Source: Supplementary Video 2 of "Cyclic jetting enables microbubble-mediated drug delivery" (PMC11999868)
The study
The authors drive single phospholipid-coated, perfluorobutane-filled microbubbles with ultrasound and film them from the side, to study how they act on nearby cells and drug uptake. Cells are human umbilical vein endothelial cells (HUVECs) grown as a monolayer on a plastic membrane, in saline containing propidium iodide as a model drug.

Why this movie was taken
One bubble (resting radius 3 µm) in contact with a cell receives a 20-cycle, 1 MHz pulse at 160 kPa. The same bubble had earlier received a 60 kPa pulse (Video 1). Single bright-field panel, no colour; propidium iodide fluorescence was imaged separately. The dark round object in the first frame fits the bubble's stated size. Bubbles float up against the cells and ultrasound comes from below, so cell and plastic should lie above the bubble; the frames do not label this. Field of view 40 × 40 µm (0.16 µm per pixel); 10 million frames per second, 0.1 µs apart; printed clock 0.1 to 20.0 µs.

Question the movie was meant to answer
How do the bubble's shape, size and position, and the adjacent cell, behave during the pulse at this pressure?

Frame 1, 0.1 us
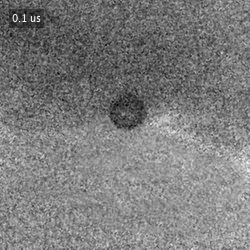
The system is a gas bubble resting against a living endothelial cell. The bubble's perfluorobutane core is highly compressible, and a phospholipid monolayer stabilises it by lowering surface tension and slowing gas loss. The HUVEC presents a thin plasma membrane, backed by a cortical actin network, which normally excludes propidium iodide. The dye enters and fluoresces on nucleic acids only if that membrane is breached. Ultrasound at 1 MHz should make the gas expand and compress about once per microsecond, or every ten frames, transmitting pushing, pulling and shear to the cell. The experiment asks whether at 160 kPa the bubble keeps pulsating as a sphere or loses that shape, and how the cell surface deforms in response.

For now the bubble appears to be at rest: its outline is round and about 6 µm across, matching the stated radius, with no visible lobes or jet. It lies where a darker zone above meets brighter fluid below, consistent with buoyancy holding it against the cell. The bright band sloping away beside it is probably light refracted at the cell's surface, but membrane, cell body and plastic cannot be told apart here. The earlier 60 kPa exposure has left a bubble of this size intact; whether it altered the coating or the cell cannot be seen.

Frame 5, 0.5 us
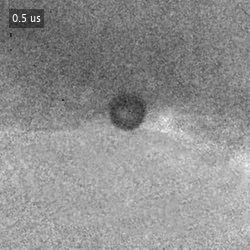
The bubble is still at rest, so the acoustic drive has probably not reached it yet. These 0.4 µs span nearly half a cycle at 1 MHz, long enough for a driven gas core to swell or shrink visibly. Yet the bubble stays round, about 6 µm across and in the same place, with changes no larger than the frame-to-frame noise. A very weak leading edge of the pulse, producing radial motion below the 0.16 µm pixel size, cannot be excluded.

The adjacent cell is not visibly deforming either. As the image becomes less noisy, the boundary between the darker zone and the fluid can be followed on both sides, rising toward the bubble and meeting its lower half. The bubble therefore probably sits in a shallow recess of the cell layer, although cell material in front of or behind it could give the same side view. This gives the resting outline against which later pushing or pulling can be judged.

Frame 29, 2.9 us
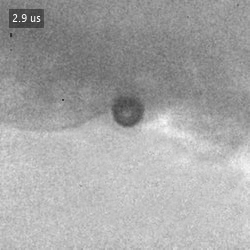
The ultrasound has now reached the bubble, and its gas core is starting to pulsate. It stays at about 5.9 µm across until roughly 2.1 µs, is slightly wider from 2.2 to 2.5 µs (about 6.1 µm), and has clearly shrunk to about 5.0 µm at 2.9 µs. A small expansion followed by compression fits the first cycle of a 1 MHz drive that is still building up. The gas has lost nearly 40% of its resting volume, so the lipids must be crowded onto over a quarter less surface; coatings squeezed this way can buckle in other work, but that cannot be resolved here.

The bubble remains round and its centre stays put, with the cell-facing and fluid-facing sides drawing in about equally, so the motion is still essentially radial. The cell boundary beside it is clearer but not measurably displaced. Any pull on the contacting membrane is therefore below what this view shows.

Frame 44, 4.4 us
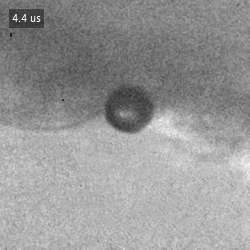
The bubble has gone from a small pulsation to large swings in step with the sound, and it is starting to lose its round shape. Its gas swells to about 7.1 µm across at 3.4 µs, shrinks to 3.9 µm at 3.9 µs and rebounds to 7.7 µm at 4.4 µs. The minima near 2.9 and 3.9 µs are one 1 MHz period apart, and the second is deeper, so the response is still building. The last rebound is roughly a sevenfold volume increase, which probably stretches the lipid coating beyond full coverage after crowding it. Collapse is faster than expansion: between 3.7 and 3.9 µs the wall moves inward at about 6 m/s.

The distortion begins at the turnaround. At 4.0 µs the gas draws out into a blunt point on the side where the cell edge meets it, and at 4.1 µs the re-expanding bubble is flattened on one fluid-facing side; by 4.4 µs it is almost round again. This could be an early surface mode or an uneven rebound caused by the nearby cell; whether it repeats will help tell. The bubble's centre also ends up about 0.3 µm closer to the cell than in the previous expansion, so it must push and pull the cell at the contact, yet the cell boundary farther away does not visibly move.

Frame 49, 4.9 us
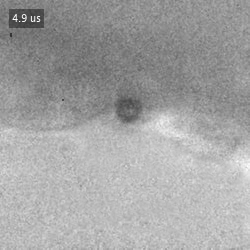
The bubble completes another acoustic cycle: its gas swells a little further, then the rising pressure and the inertia of inrushing fluid collapse it quickly. It peaks near 8.2 µm across at 4.5 µs, shrinks slowly at first, then falls from about 6.3 to 4.2 µm in the last 0.1 µs, a wall speed of roughly 10 m/s. Small sizes at 2.9, 3.9 and now 4.9 µs show it following the 1 MHz drive, though the true minimum may fall between frames. Its lipid coating must cope with nearly twice its resting area, then about half, so it probably ruptures or buckles and may shed lipid.

The angular outline has mostly rounded out by 4.5 µs, with only slight flattening afterward, so a growing surface mode is not yet established. The cell-facing wall retracts almost 2 µm without opening a visible gap; fluid, cell surface or both must follow it. The more distant cell boundary stays put.

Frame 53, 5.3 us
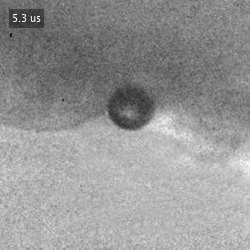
The bubble loses its spherical shape at the turnaround from collapse to rebound. Its gas reaches its smallest sampled size at 5.0 µs, slightly later than I had taken it, as a wedge about 4.3 µm across near the cell that tapers toward the fluid. By 5.1 µs it is re-expanding, flattened on the cell-facing side and along one fluid-facing flank, and by 5.3 µs it is nearly round again at about 7.4 µm.

The lopsidedness seen at 4.1 µs has returned one acoustic cycle later, now more strongly, which supports a shape instability growing over cycles. Small distortions can amplify as fluid decelerates around the compressed gas; an unevenly buckled coating or the cell's one-sided resistance to flow could seed them. The flat cell-facing wall might be an early infolding, but no jet through the bubble is resolved.

The distant cell boundary still does not visibly move, so any extra stress is probably concentrated at the contact, where this view cannot show membrane damage.

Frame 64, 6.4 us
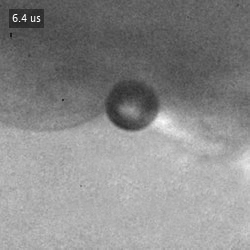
The bubble collapses harder than in the last cycle and moves slightly toward the cell. Its gas peaks near 8.5 µm across at 5.5 µs, is still round at about 5 µm at 5.9 µs, then crumples by 6.0 µs into an angular remnant about 3.5 µm across that narrows toward the fluid. It rebounds wider than it is tall at 6.2 µs and returns to a nearly round 8.5 µm at 6.4 µs. Distortion again appears one period later, strengthening the case for a shape instability released around each collapse.

The remnant and the rebounding bubble lie about 0.5 µm closer to the cell than the previous expanded bubble. Sound radiation force, or inflow made uneven by the cell, could cause this. The distortion may include infolding, but no jet is resolved.

A faint shadow at 6.0 µs and a thin arc at 6.2 µs lie on the fluid side of the gas; they could be cell surface lining the recess, shed lipid or refraction. The distant cell boundary remains still.

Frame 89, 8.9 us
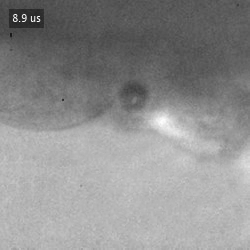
The bubble goes through two more full collapses and enters a third, pulsating more strongly and shifting toward the cell around them. Its gas reaches about 8.8 µm across at 6.5 µs, crumples at 7.0 µs into a slanted, angular remnant about 3.3 µm across, and swells to 9.2 µm at 7.5 µs. It is small again at 7.9–8.0 µs, reaches 9.5 µm at 8.6 µs, the widest so far, and falls to about 4.5 µm at 8.9 µs. The distortion at 7.0 and 8.0 µs again comes at the turnaround and mostly rounds out as the gas expands.

Between 7.7 and 8.1 µs the fluid-facing wall ends up nearly 3 µm closer to the cell while the cell-facing wall shows almost no net change, and the rebounding bubble is wide and flattened on its fluid side. Such one-sided inflow near a surface can precede jetting in other systems, but no jet is resolved here. The small bright spot at 8.9 µs may simply be transmitted light.

The expanded bubble's centre is now more than 1 µm closer to the cell than at 6.5 µs, so it probably presses in more deeply. A grey patch lies on its fluid side at each minimum; cell surface, shed lipid or blur from fast collapse could explain it. The distant cell boundary holds.

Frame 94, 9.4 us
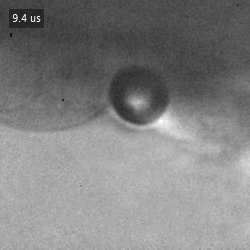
The bubble passes through its compression minimum and rebounds, its gas gaining roughly ninefold in volume within 0.4 µs. It spans about 4.6 µm at 8.9 and 9.0 µs, so the true minimum may lie between them, then reaches 6.4 µm by 9.1 µs and 9.6 µm by 9.4 µs. The wall moves out at about 9 m/s at first, then 5 to 6 m/s as the gas pressure falls. This rebound stays nearly round, so the shape distortion does not grow steadily every cycle, though a brief one could fall between samples.

Near the minimum, the gas moves almost 1 µm sideways along the cell layer, away from the rounded cell bulge beside it, then holds its centre. A small bubble has little added mass, so uneven inflow can displace it quickly; a one-sided collapse is another possibility.

The grey patch persists beside a sharply imaged 9.0 µs bubble, which argues against collapse blur and makes cell surface or shed lipid likelier. The distant cell boundary remains still.

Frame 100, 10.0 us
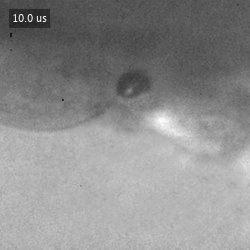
The bubble now collapses mostly from its fluid-facing side and probably folds inward toward the cell. Its gas reaches about 9.8 µm across at 9.5 µs, the widest so far, and is still a nearly round 7.7 µm at 9.8 µs. By 9.9 µs only a faint cap about 4.4 µm wide remains, darkest next to the cell and paler toward the fluid. Such a crescent fits fluid driving into the gas as a jet, the strongest hint yet, although blur or a broken-up remnant could look similar in one frame.

At 10.0 µs the gas is rebounding, about 5 µm wide and flattened on the fluid-facing flank that points away from the rounded cell bulge. Since 9.8 µs that side has moved roughly 3.2 µm cellward, while the cell-facing wall shows little net change. The gas also swings about 0.8 µm back toward the bulge, undoing most of the last collapse's sideways jump, so the inflow is not uneven in one fixed direction. Distortion thus returns strongly after the rounder previous rebound.

The grey patch stays where the expanded bubble lay instead of following it inward. Anchored cell surface would do this, and so might shed lipid left behind. The rounded cell bulge holds its outline, so strong deformation remains local; membrane breach cannot be judged here.

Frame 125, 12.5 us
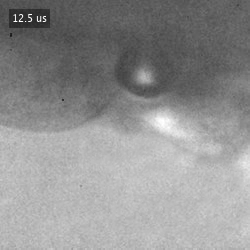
The pulsating bubble is now migrating into the cell layer in steps, one at each collapse, probably pushing and stretching the cell surface ahead of it. Its gas spans 9.4 to 9.8 µm at the expansions near 10.5, 11.5 and 12.5 µs. The expanded bubble's centre moves about 1.1 µm deeper around the 10.9–11.0 µs collapse and about 1.7 µm around the one at 11.9 µs, and it also drifts sideways, away from the rounded cell bulge. Elsewhere, stronger, lower-frequency ultrasound made microbubbles jet repeatedly, regrow almost round and translate in sudden steps (PMC6863384). Uneven inflow or sound radiation force without a jet could also ratchet a bubble toward a surface.

The shape fails in different directions. From 10.1 to 10.4 µs the flattened flank faces away from the bulge; from 11.0 to 11.4 µs it faces the bulge. A dark band splits the light core of the regrowing gas at 11.1 µs and is gone by 11.2 µs: fluid crossing the gas or a folded wall could do this, so the jet suggested at 9.9 µs remains unconfirmed. At 11.9 µs the gas almost vanishes, then regrows as a single bubble from 12.0 µs.

As the bubble advances, its cell-facing edge fades into the darker zone while grey material stays on its fluid side, and the bulge's near flank can be followed deeper beside its path. The cell may be enclosing it, or the bubble may have left focus or slipped beside cell material. Membrane breach cannot be judged.

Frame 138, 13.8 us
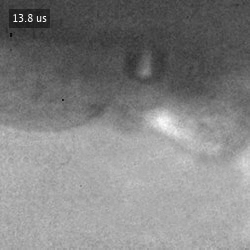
The bubble advances another step into the cell layer, and its collapse increasingly runs along the axis pointing into the cell. Its gas shrinks from about 8.7 µm wide at 12.7 µs to a faint remnant about 4 µm wide at 12.9 µs, where two dark flanks border a paler core. By 13.1 µs its fluid-facing wall is roughly 4 µm closer to the cell, and the rebound recovers only about 3 µm, leaving a net shift near 1.3 µm by 13.6 µs at a similar size. The earlier sideways drift has stopped.

At 13.8 µs the gas, compressing again, has steep flanks and a narrow light streak pointing cellward. Paired flanks around a light core fit fluid jetting through the gas, repeating the hint at 9.9 µs, but light transmitted through an elongated bubble could look similar.

Such a jet would concentrate force on a small patch of membrane. The cell bulge keeps its outline, so whether the bubble is indenting, entering or slipping past the cell stays open.

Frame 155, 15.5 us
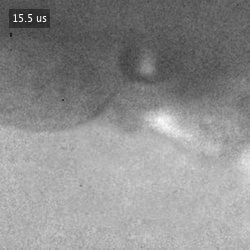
The ultrasound still drives full collapse and rebound, but the bubble's advance into the cell layer has nearly stopped. Its gas has no clear outline from 13.9 to 14.1 µs, rebounds to about 7.5 µm across by 14.4 µs and 8.5 µm by 14.7 µs, then is lost again from 14.9 to 15.1 µs. A small, faint remnant at 15.2 µs grows to roughly 9 µm by 15.5 µs. The fluid-facing wall lies about 3 µm closer to the cell in that remnant, yet swings back to within half a micrometre of the same place at 13.6, 14.6 and 15.5 µs. Resistance from compressed cell material or the plastic could explain this halt.

The light core I linked to a jet at 13.8 µs also appears in these rounded, expanded bubbles, so transmitted light now explains it better; jetting near the unresolved minima remains possible.

The bulge's near flank and farther outline show no clear movement with collapse or rebound. Cell material about 7 µm from the bubble's axis, on the side away from the bulge, does change with each cycle: it darkens while the gas is expanded and returns to about its resting brightness at each collapse. The swelling gas may squeeze the cell sideways there, or may simply bend light away from it.

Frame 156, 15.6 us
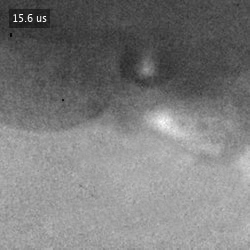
The bubble is close to its largest size in this cycle, so its wall has nearly stopped and the gas holds its volume before the next compression. Its width stays near 9 µm, with the edge away from the bulge too faint to measure well. The fluid-facing wall moves outward by only about half a micrometre or less, compared with several micrometres per cycle around collapse. At this stage the gas is probably below ambient pressure and the surrounding fluid's outward inertia is almost spent. The bubble therefore remains at the depth where its advance into the cell layer slowed.

The light core persists as a tapered patch while the gas is expanded, which again favours transmitted light over a jet.

The cell bulge's near edge looks less distinct in this darker frame but has not clearly shifted, and the cell material on the bubble's other side keeps its darkened, gas-expanded appearance. The bulge's farther outline is unchanged.

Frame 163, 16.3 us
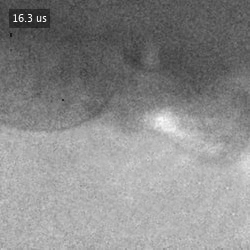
The ultrasound drives another full collapse, and the gas survives it. After its brief pause near maximum, the bubble is still about 8 µm across at 15.7 µs and shrinks to roughly 6 µm at 15.8 µs. It has no traceable outline from 15.9 to 16.1 µs, then returns faintly by 16.2 µs along the same axis. Collapse again outpaces recovery. The gas may be a tiny compressed remnant, briefly fragmented, or hidden by the dark cell layer, so a jet can be neither seen nor excluded.

At 16.3 µs the bubble is still regrowing. Its fluid-facing wall lies about 2 µm closer to the cell than at 15.6 µs, but the last cycle's similar displacement reversed on re-expansion, so this is not yet a new advance.

The cell material beside the bubble brightens at 15.9–16.0 µs, as in earlier collapses, and starts to darken again as the gas returns, so this response follows gas size. The bulge's near flank varies in sharpness from frame to frame without a clear shift, and its farther outline holds.

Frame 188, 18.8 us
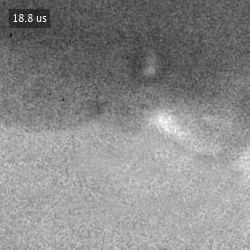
The ultrasound is still driving the bubble about once per microsecond, and the gas survives two more collapses without clearly advancing into the cell layer. It re-expands to roughly 8 µm by 16.7 µs, leaves only a trace near 17.1 µs, regrows by 17.5 µs, has no outline at 18.0 µs and is expanded again by 18.6 µs. At matching points in the cycle, 16.6 and 18.6 µs, the fluid-facing wall lies at nearly the same depth, so the apparent displacement at 16.3 µs reversed. Compressed cell material or the plastic probably still resists deeper movement.

The bubble's rim is fainter at 18.8 µs. Its light core is still bright and the gas is probably already shrinking toward the next collapse, so this is not good evidence of gas loss; the noisier image also blurs the rim.

The cell material beside the bubble goes on brightening at each collapse and darkening at each expansion. The bulge's near flank is smooth in some frames and smudged in others, without a consistent link to gas size, and the farther outline holds.

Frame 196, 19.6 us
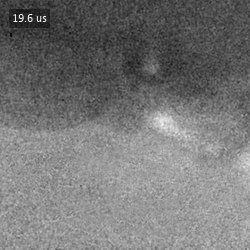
The ultrasound drives one more collapse and rebound, and the gas again survives without a clear further advance into the cell layer. The bubble is still traceable at 18.8 µs but has no outline from 18.9 to 19.1 µs. It returns faintly by 19.2–19.3 µs and has a dark rim again by 19.5 µs, so collapse still outpaces recovery. By 19.6 µs it is roughly 8 µm across, and its fluid-facing wall is within about half a micrometre of its 18.8 µs depth.

The renewed rim argues against substantial gas loss as the reason for the faintness at 18.8 µs.

The cell material beside the bubble brightens when the gas is untraceable near 19.0 µs and darkens as it regrows, again following gas size. The bulge's near edge changes sharpness between single noisy frames, so no flexing can be read from it. The farther outline holds, and membrane breach remains unseen.

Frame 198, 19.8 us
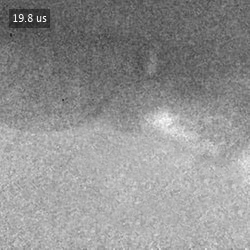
The bubble turns from its maximum toward what should be the last collapse on film. At 19.6 and 19.7 µs its gas barely changes, with a dark fluid-facing rim still traceable. By 19.8 µs that rim is faint and lies only a few tenths of a micrometre closer to the cell. The previous collapse came near 19.0 µs, so compression here keeps time with the 1 MHz drive. Motion began only around 2.1 µs, so the 20-cycle pulse should outlast the movie.

The light core narrows from about 2.5 to 1.8 µm and becomes a streak pointing into the cell layer. The same narrowing came just before earlier collapses, as at 13.8 µs, which suggests the gas repeatedly lengthens along this axis as its flanks close in. Transmitted light through an elongated bubble could explain it; a jet through the gas could too, but no jet tip or pierced wall is resolved.

The cell bulge's farther outline holds, and its near edge is too faint to judge.

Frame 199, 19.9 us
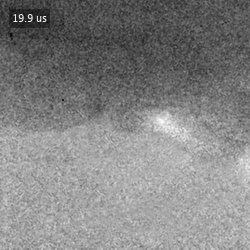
The ultrasound completes another fast collapse, and the gas drops out of view. The faint rim and the light streak still present at 19.8 µs are both gone at 19.9 µs, leaving the dark zone featureless where the bubble was. The gas was also untraceable at 18.9 µs, so this timing again matches the 1 MHz drive. The bubble is probably squeezed to a small remnant, though brief fragmentation or masking by the dark, noisy cell layer would look the same. Earlier rebounds suggest it has not dissolved, but this frame alone cannot show that it survives.

The streak vanishing with the gas shows that it depends on the bubble and is not a lasting hole or channel in the cell. It does not separate transmitted light from a jet.

The cell material beside the bubble brightens in the same frame, as at earlier collapses, which supports a sudden loss of gas volume and not just a noisier image. The grey material on the fluid side stays in place. The bulge's farther outline holds and its near flank is too noisy to judge, so membrane breach remains unseen.

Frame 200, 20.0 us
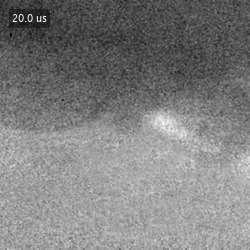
The bubble stays near its compression minimum as the movie ends, so its last rebound is not filmed. Its gas is untraceable at 20.0 µs, as at 19.9 µs. After the previous collapse it was also lost from 18.9 to 19.1 µs and returned faintly by 19.2–19.3 µs, so this gap is expected at 1 MHz. A tiny remnant, brief fragments or masking by the dark cell layer all remain possible, and survival beyond this collapse cannot be shown.

The cell material beside the bubble is still bright, as it was around earlier minima, which fits gas that remains small. The bulge's near edge looks smoother here, but its sharpness has varied between frames without following gas size. The grey material and the bulge's farther outline hold.

Over the pulse, then, the bubble went from round pulsation to distorted collapses and stepped toward the cell before largely stalling. Jetting and membrane breach remain unproven here.

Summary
A lipid-coated gas bubble turns ultrasound into local mechanical work on an endothelial cell: its compressible gas swells and collapses each acoustic cycle, moving fluid and cell surface. Here the bubble rested, round and about 6 µm across, until roughly 2.1 µs, then pulsated near 1 MHz. Motion stayed essentially radial through 2.9 µs. From 4.0 µs lopsided shapes appeared around most collapses, with angular remnants at 6.0 and 7.0 µs, a crescent-like cap at 9.9 µs and a split light core at 11.1 µs. The expanded bubble grew to nearly 10 µm by 9.5 µs. It also stepped toward the cell around collapses; by 12.5 µs its centre had moved about 6.7 µm deeper and 2.8 µm sideways, with grey material left on its fluid side. From about 14 µs the advance largely stalled while cycles of collapse and rebound continued to 19.7 µs. The gas is untraceable at 19.9–20.0 µs, near an expected minimum. Uneven inflow near the cell and sound radiation force probably drove the shift; repeated jetting may have contributed.

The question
The movie answers this partly. Size is clear: large 1 MHz volume swings, from 6 µm at rest to nearly 10 µm; minima are filmed until about 12 µs and mostly untraceable later. Shape is clear at first: round at 0.1 and 2.9 µs, distorted at 5.0, 6.0, 7.0 and 9.9 µs, yet often round when expanded (5.3, 6.4 µs). Cyclic jetting is plausible from the 9.9, 11.1 and 13.8 µs frames, but no jet tip is resolved. Position is clear: net movement toward the cell (compare 0.1, 5.3 and 12.5 µs), then a stall. The 60 kPa movie of the same bubble, which its legend says had too little pressure for piercing jets, also shows angular collapses and a creep of about 3 µm toward the cell. Distortion and approach alone therefore do not prove jetting; the higher pressure adds larger expansion (nearly 10 against about 8 µm), deeper and faster travel, and a sideways shift. The cell's response is poorly resolved: the bulge's farther outline holds, cell material beside the bubble darkens with each expansion, contact deformation is inferred, and membrane breach cannot be judged without the propidium iodide images.

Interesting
1. Grey material stays where the bubble first lay (12.5–20.0 µs). A similar patch appears at 60 kPa once the gas shrinks away, so it does not need deep entry. It could be cell surface lining the resting recess, an out-of-focus cell fold, or shed lipid. Confidence is high that it persists, low on identity. Labelling plasma membrane and bubble lipid separately, with confocal imaging before and after, would test this.

2. The bubble's path runs beside a rounded cell bulge, whose flank extends into the layer at 16.3 µs and does not measurably move with the late cycles. On the bubble's other side, cell material about 7 µm from its axis darkens at each expansion and brightens at each collapse. The bubble may have wedged between neighbouring cells rather than indenting one, squeezing the softer side, or the gas may only deflect light there. Confidence is high in the cyclic change, low in its cause, because a side view overlays depths. VE-cadherin labelling, beads in the cells, and targeting bubbles to junctions or cell centres would test it.

3. Inward stepping stalls while pulsation continues: at successive expansions from 13.6 µs the fluid-facing wall returns to the same depth within about half a micrometre. Compressed cortex, nucleus or plastic could set the limit. Confidence is high in the stall, low in its cause. Disrupting actin, softening the substrate or varying cell thickness, with the plastic surface marked, would separate these.

